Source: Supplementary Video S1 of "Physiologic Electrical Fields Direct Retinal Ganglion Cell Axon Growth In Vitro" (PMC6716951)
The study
The authors culture pieces of full-thickness retina from postnatal day 0 to 5 CD1 mice on poly-lysine and laminin in electrotaxis chambers, pass direct current through the medium, and film the axons that project from the explant edge. They test whether an electrical field (EF) influences the direction and rate of axon growth, and whether Rho GTPases are involved.

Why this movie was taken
It tests a change of EF polarity during growth. An explant grown overnight was, according to the matching figure, exposed to 100 mV/mm for 6 h, then the polarity was reversed by 180° and filming continued for 6 h, one image every 20 min. No drug and no fluorescent marker are mentioned; the images are greyscale. The black minus sign marks the cathode side and the red plus sign the anode side; they swap places (minus at top in the first frame, at bottom in the last). No clock or scale bar is seen in the first and last frames.

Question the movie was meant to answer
Does reversing the EF polarity alter the growth of axons already exposed to an EF, and if so, how and how soon?

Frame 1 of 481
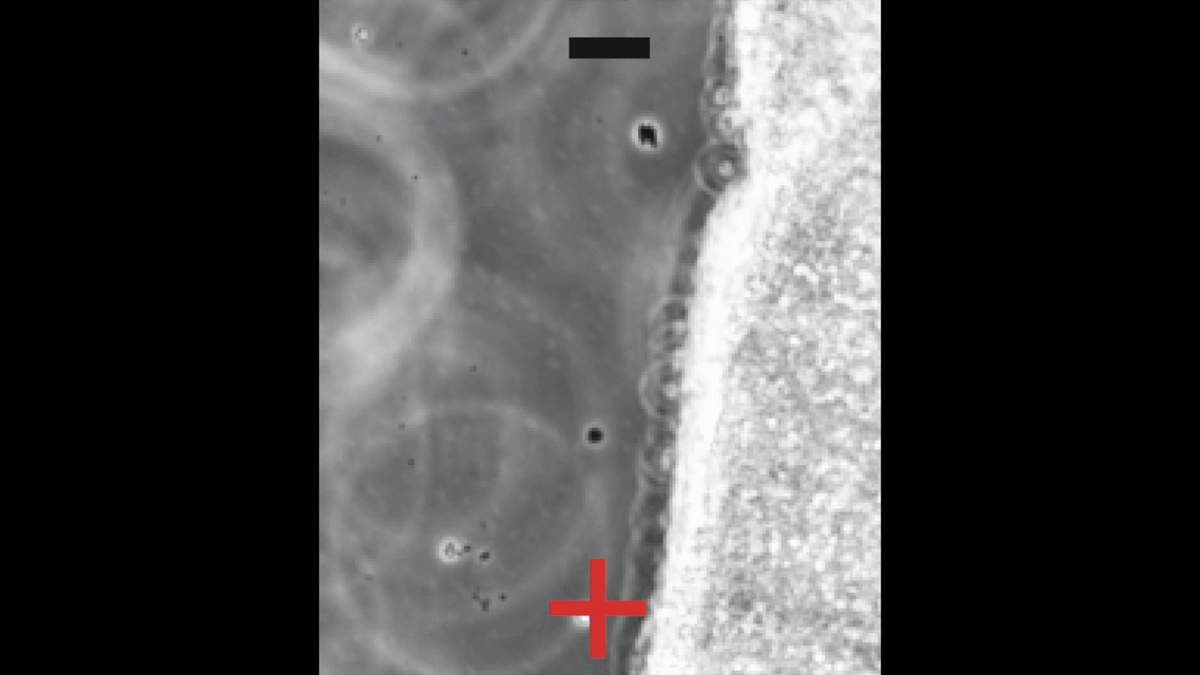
The retinal explant, thick and densely cellular, ends at a margin facing laminin-coated substrate. Its retinal ganglion cells normally send axons across the inner retina to the optic nerve head. Cutting the tissue severs that path, so axons can regrow or extend from the edge onto the laminin, which growth cones grip through integrins. Each growth cone advances by assembling actin at its front, coupling it to these adhesions, and letting microtubules follow; Rho GTPases regulate that actin, so biasing them across the growth cone could steer it.

The applied field runs roughly along the margin, so a turn toward either pole should be distinguishable from simple outward growth. At 100 mV/mm, a growth cone 10 µm wide would feel only about 1 mV across it, a weak but persistent cue. In other systems, such as Xenopus spinal neurons, neurites turn toward the cathode. Reversing the polarity asks whether axons keep a set direction or go on reading the field.

At this point the margin carries a thin fringe with rounded, translucent bulges, probably cells or blebs at the cut edge. No axon is clearly resolved on the open laminin, so directional growth cannot yet be judged; fine processes may be hidden by the edge halo.

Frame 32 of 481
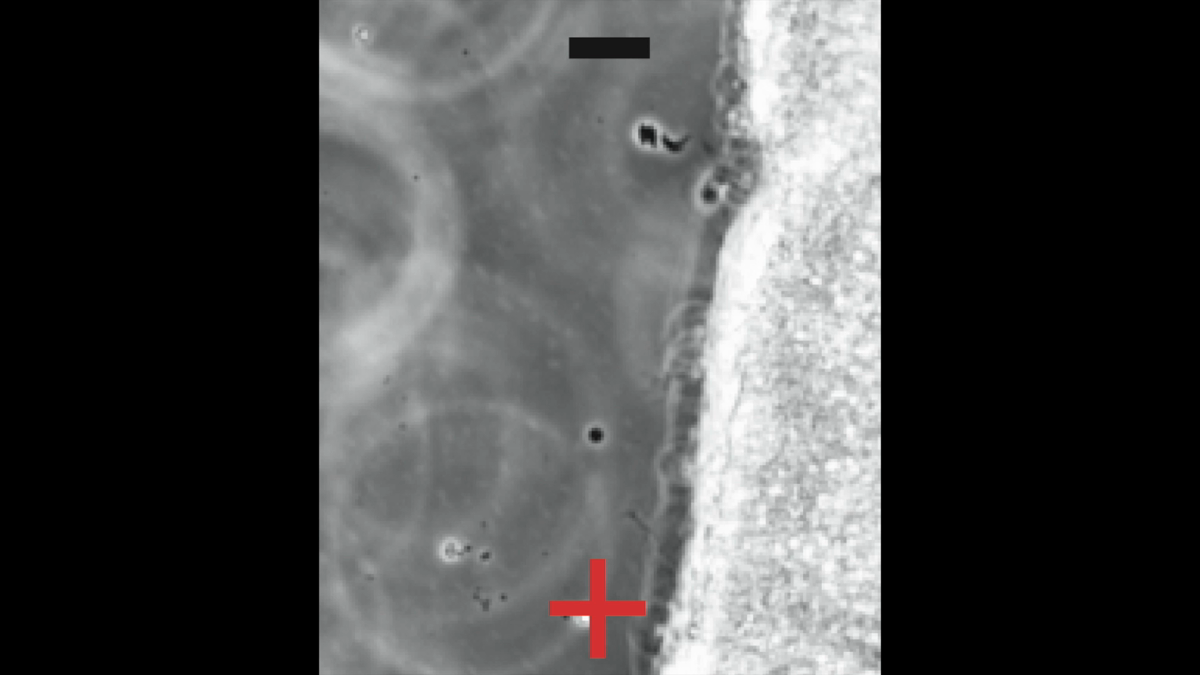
A first candidate axon now emerges from the explant: near the anode end of the margin, a short, thin dark process crosses the fringe onto open laminin, angled outward and toward the cathode. Its growth cone is probably gripping laminin and pulling forward on newly assembled actin. One short process cannot show steering, since it may simply have left the tissue at that angle.

The explant edge meanwhile draws back, and its fringe moves with it, while particles on the substrate stay put, so the tissue itself is moving rather than the stage. Actomyosin tension in the cut retina or weak attachment at the rim could cause this. Several translucent bulges shrink or disappear, as expected if some were transient blebs. Near the margin's notch, a compact dark body and a curved dark fragment appear; these could be a shed cell and debris, or part of another process. Polarity has not yet changed.

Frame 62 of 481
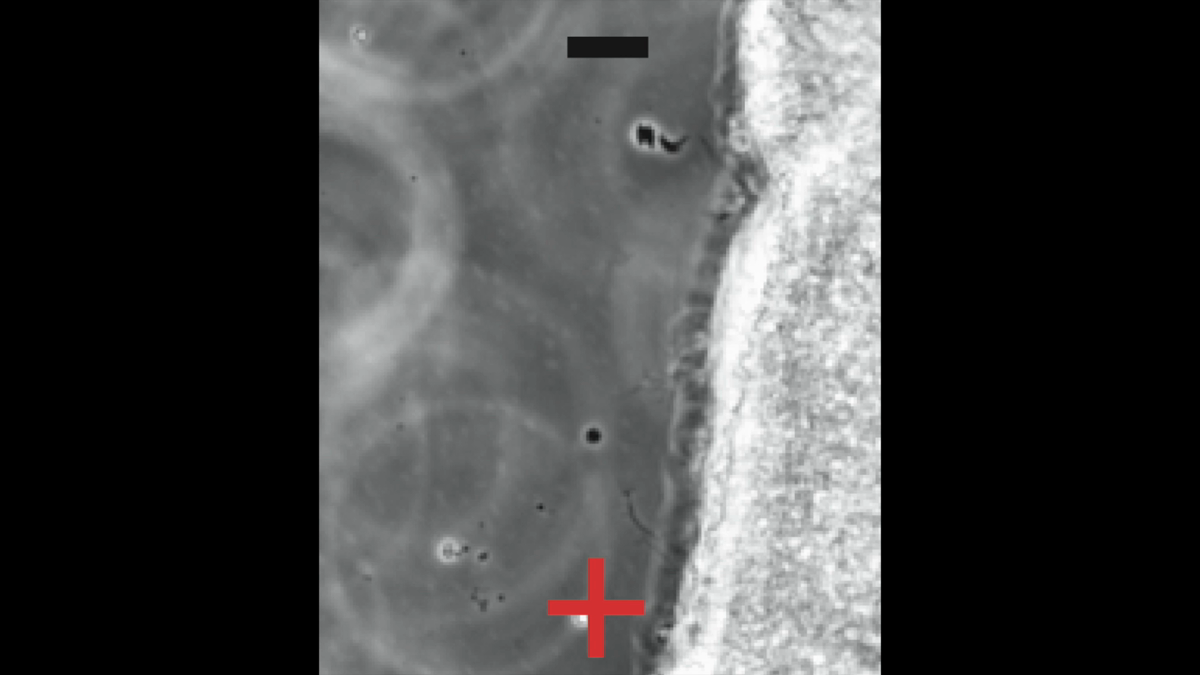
The axon near the anode end now gives the first sign of steering: its shaft still leaves the explant obliquely, but its new length bends toward the cathode and runs almost along the field. It has roughly doubled in visible length in a single image step, which is 20 min at the stated interval and longer if images were left out. Some of the added length near its base is shaft uncovered as the explant edge keeps drawing back. The bend lies in the newly grown part, as expected if the growth cone builds and anchors actin preferentially on its cathodal side while microtubules fix the path behind it. A spontaneous turn remains possible.

Beside the notch, a second thin process is clearer, also slanting outward and cathodally; shorter, fainter candidates appear along the fringe. The curved dark fragment stays unchanged, favouring debris, while a rounded dark body at the notch has gone. Bulges along the margin continue to flatten.

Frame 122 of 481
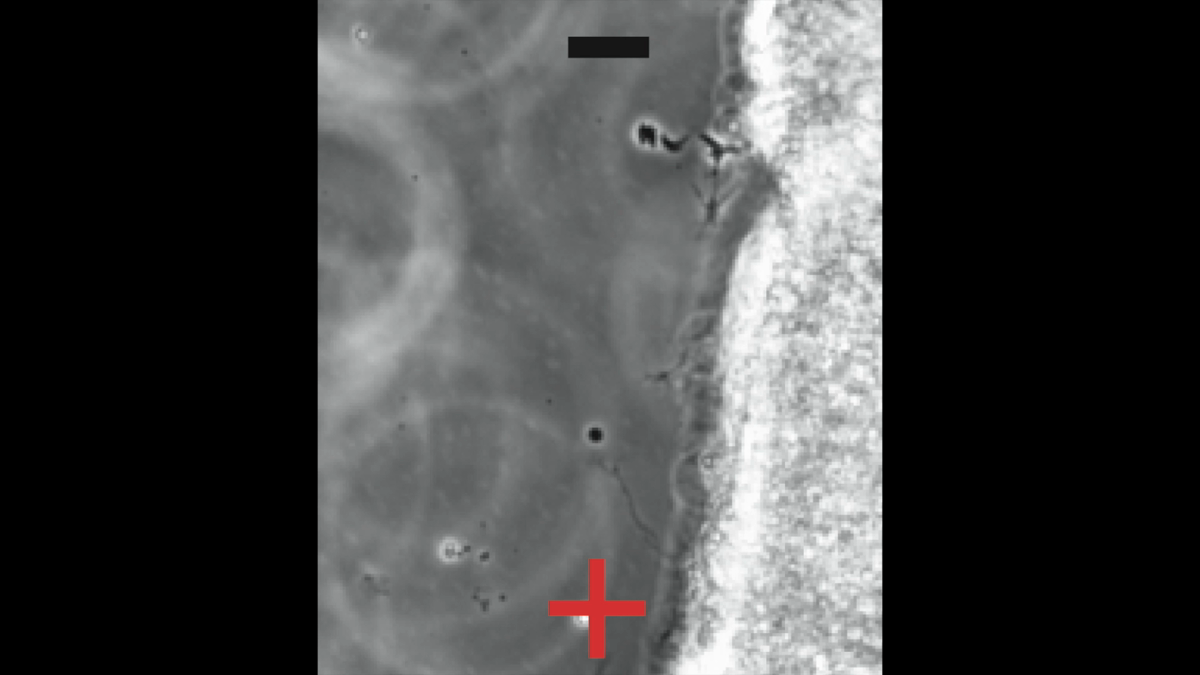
The axon near the anode end keeps lengthening toward the cathode, but on a diagonal that also carries it away from the explant. Its tip advances first and then gains little, becoming broader and forked, as if the growth cone has paused to spread and probe the laminin. The net cathodal bias persists, but with this outward veer the earlier bend is weaker evidence for close alignment with the field.

Not every process follows that bias. Midway along the margin, a process darkens at its tip but makes no net advance, and its tip points outward, slightly anodal to its visible shaft.

At the notch, thick, dark, multi-armed bodies now emerge, joined by a thin strand running anodally. This corrects my reading of a single slender axon there: these are probably migrating cells, perhaps glia or microglia, although enlarged growth cones remain possible. The edge still retracts, and a fresh bulge shows that its membrane remains active. Polarity is unchanged.

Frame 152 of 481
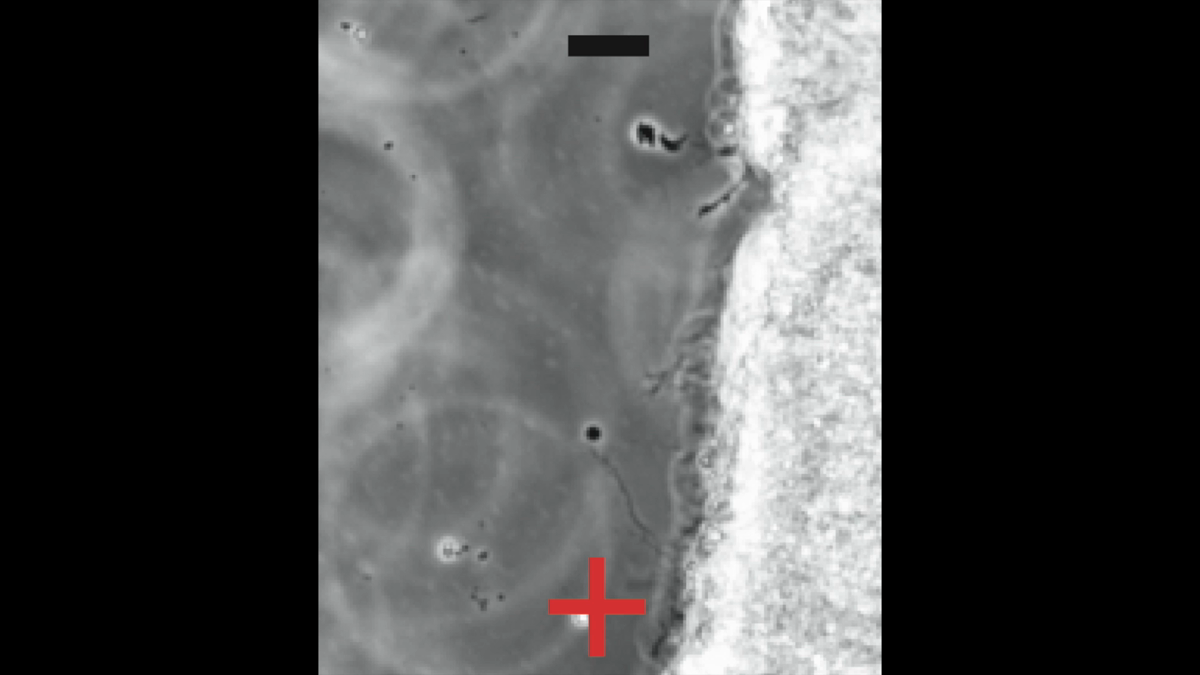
The axon near the anode end shifts from probing back to a single leading process: its broad, forked tip resolves into a slim end that gains a short distance, mostly toward the cathode. The growth cone has probably kept one branch and withdrawn the other as microtubules entered the stabilised side. Its tip now lies close to a round particle, so contact could also influence its next move.

Midway along the margin, the other process splits into two short branches, one outward and one angled toward the anode. This local exploration shows that cathodal bias is not uniform.

At the notch, the multi-armed bodies and their connecting strand give way to one tapered process slanting outward and anodally, plus a small dark remnant at the edge. Such rapid remodelling, within one image step (20 min at the stated interval), fits motile cells, though retraction of enlarged growth cones remains possible; identity is unresolved. Bulges enlarge near the cathode end while others flatten. Polarity is unchanged.

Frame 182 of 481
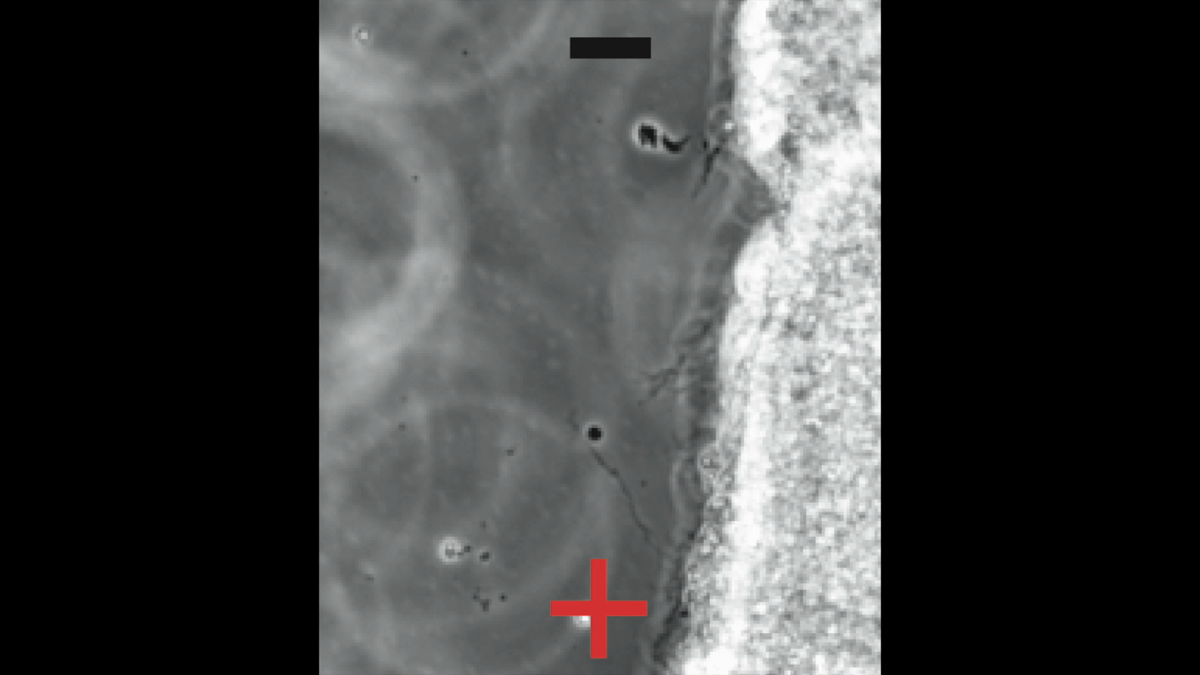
The axon near the anode end seems to get past the particle in its path: a faint, thin process now lies on the particle's cathodal, outward side, in line with the shaft. If this is the same axon, its growth cone kept its diagonal heading, so the particle acted as neither a stop nor a lasting turn cue; the join is hidden by the particle. The shaft behind is a little straighter, probably from growth-cone traction and edge retraction pulling it taut.

Midway along the margin, both branches persist and lengthen slightly, one outward and one anodal, so that axon has still not chosen a side.

At the notch, the tapered process is gone and a branched one lies nearer the cathode-side lip, its faint tip pointing anodally. This rapid replacement still fits a motile cell. The notch widens as the tissue retracts, leaving fine strands between its edge and the fringe, probably retraction fibres or processes still attached to laminin. The large cathode-end bulges have mostly flattened. Polarity is unchanged.

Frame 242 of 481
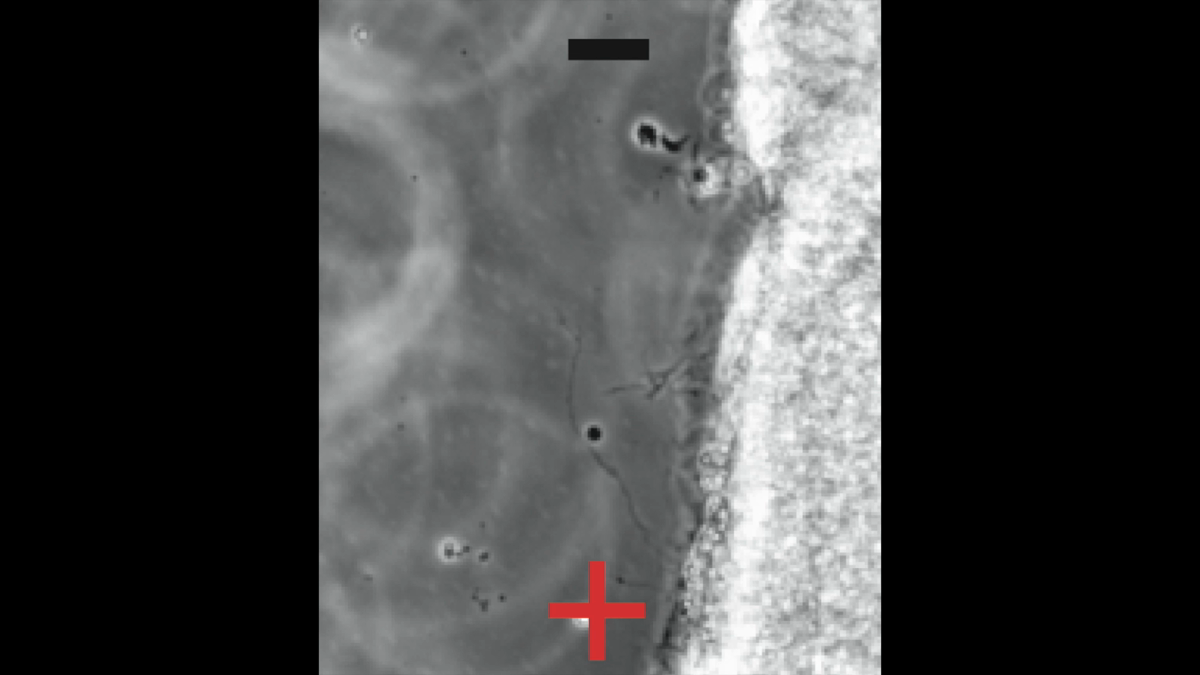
The axon near the anode end now commits to growth toward the cathode: beyond the particle, its new shaft runs almost along the field for several times the length seen there before, gaining most in the later part of the interval. Its growth cone is probably adding actin and microtubules persistently on the cathodal side, though the tip now veers outward again. This continuous shaft supports its being one axon, but the bend lies just past the particle, so I was too quick to dismiss contact as a turn cue.

Other processes still do not align: the mid-margin axon extends its outward branch almost across the field while its anodal branch stays short, and a thin new process with a dark tip leaves the anode end straight outward.

At the notch, the branched process gives way to a rounded, bright body among bulges, perhaps a cell rounding up or blebbing under stress. Polarity is unchanged near the movie's midpoint, so this mixed pattern is the baseline for reversal.

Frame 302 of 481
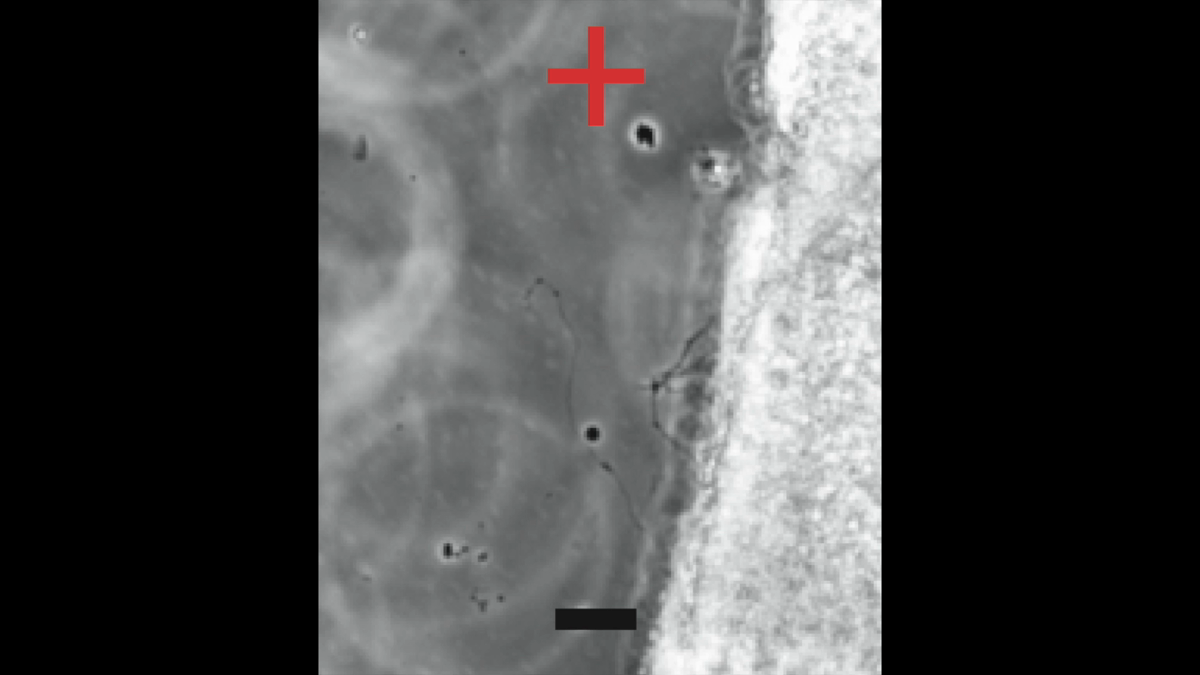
The axons appear to go on reading the field rather than keeping a set direction. The first image under reversed polarity shows the long axon longer toward the old cathode, now the anode, though some of that growth may predate the switch. One image later its end forms a hairpin, the tip pointing outward and toward the new cathode. That is 20 to 40 min after the switch at the stated interval, or 45 to 90 min if the images are spread evenly over 12 h. The hairpin lies short of the tip's earlier furthest reach, so the newest stretch was withdrawn or dragged back as the end turned. The shaft nearer the explant stays in place, as expected if microtubules and laminin adhesions stabilise it while actin is rebiased in the growth cone. A dark swelling now sits on it beside the particle.

The mid-margin axon sends a long process from its branch point toward the new cathode, probably from its existing short branch, while its outward branch shrinks almost to the branch point. The field may thus select among branches. The thin process nearest the new cathode had bent the opposite way in the first reversed image, and is now lost from view.

The explant edge pivots abruptly in the same image step as the turn, withdrawing near the new anode and spreading outward near the new cathode. Tissue pull or disturbed medium could therefore have helped swing loosely attached axon ends.

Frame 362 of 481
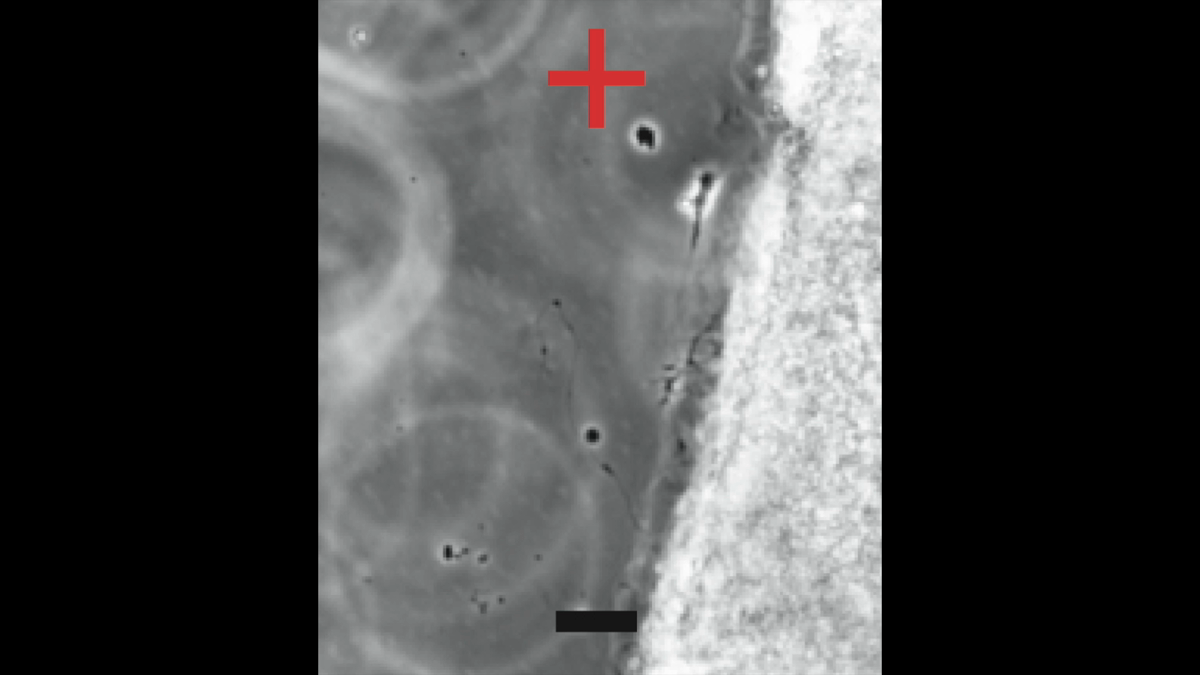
The long axon carries its turn through: its tip grows toward the new cathode, doubling back almost parallel to its own shaft, with most of the gain in the first of these two image steps. In that same step the hairpin's apex slips back and closer to the shaft, then holds at a dark swelling while the tip still gains a little. The advancing growth cone probably pulled slack, weakly attached axon taut until it reached a firmer anchor, adding new length beyond the bend. Continued lengthening after the bend makes passive displacement alone an unlikely cause of the turn.

The mid-margin axon's long cathodal process drops out of view on the open laminin early on, with a dark body left in the fringe, while its branch point is drawn nearer the tissue and later becomes a spiky cluster. The process may have retracted, broken or been drawn into the fringe.

At the notch, the rounded body extends a tapered process toward the new cathode. Earlier notch processes pointed the same way under the old polarity, so edge geometry could explain it. The explant edge keeps pivoting, but far more slowly than in the previous interval.

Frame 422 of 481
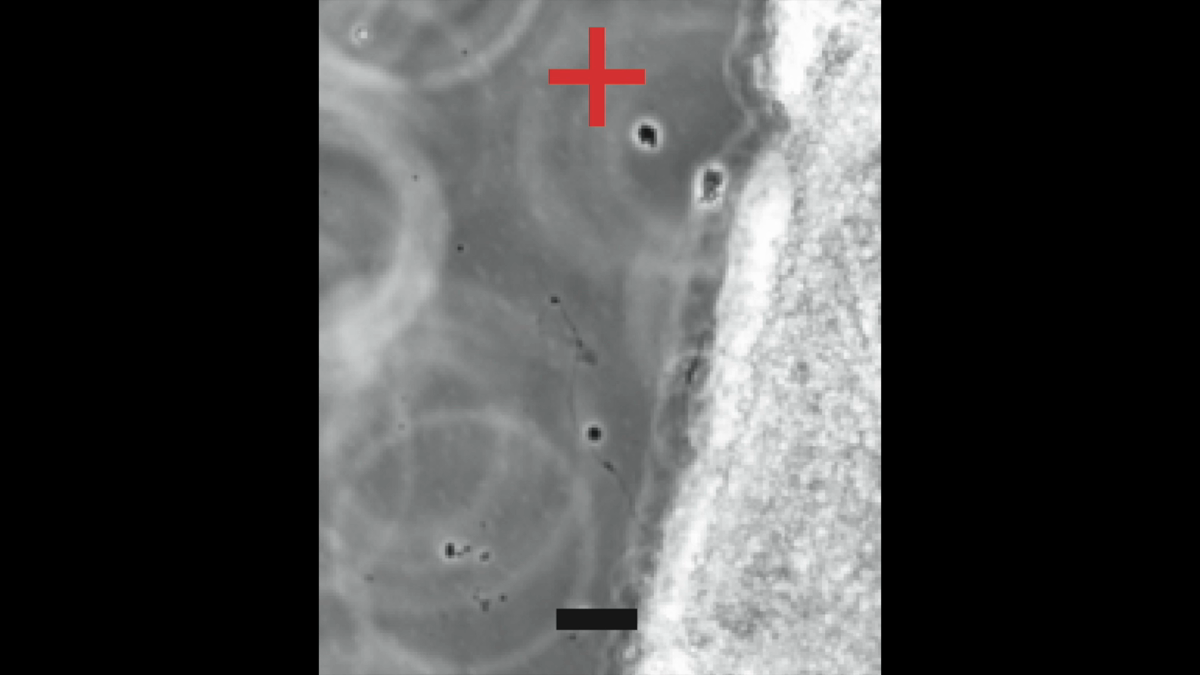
The long axon loses its returning arm but starts exploring toward the new cathode from further back. The arm first shortens and curls inward toward the shaft, then fades to a faint stub. A dark swelling meanwhile appears at the shaft's own bend, and one image step later a thick, spread ending, probably a growth cone, projects from that spot on the tissue side, obliquely toward the new cathode. The shortened arm had ended well outward of the shaft, so a new collateral branch from the swelling is likelier than the old tip crossing over. The cathodal bias would then pass from a failing tip to a side branch, though net gain is small.

The mid-margin axon's spiky cluster gives way to a cathodally directed process reaching the dark body in the fringe, so that body was probably its growth cone and my earlier suggestion of breakage is less likely. The process and the dark body then disappear from view, leaving a short remnant nearer the branch point, so the response again fails to last.

The notch cell withdraws its tapered process and rounds into a compact body, perhaps detaching or dying.

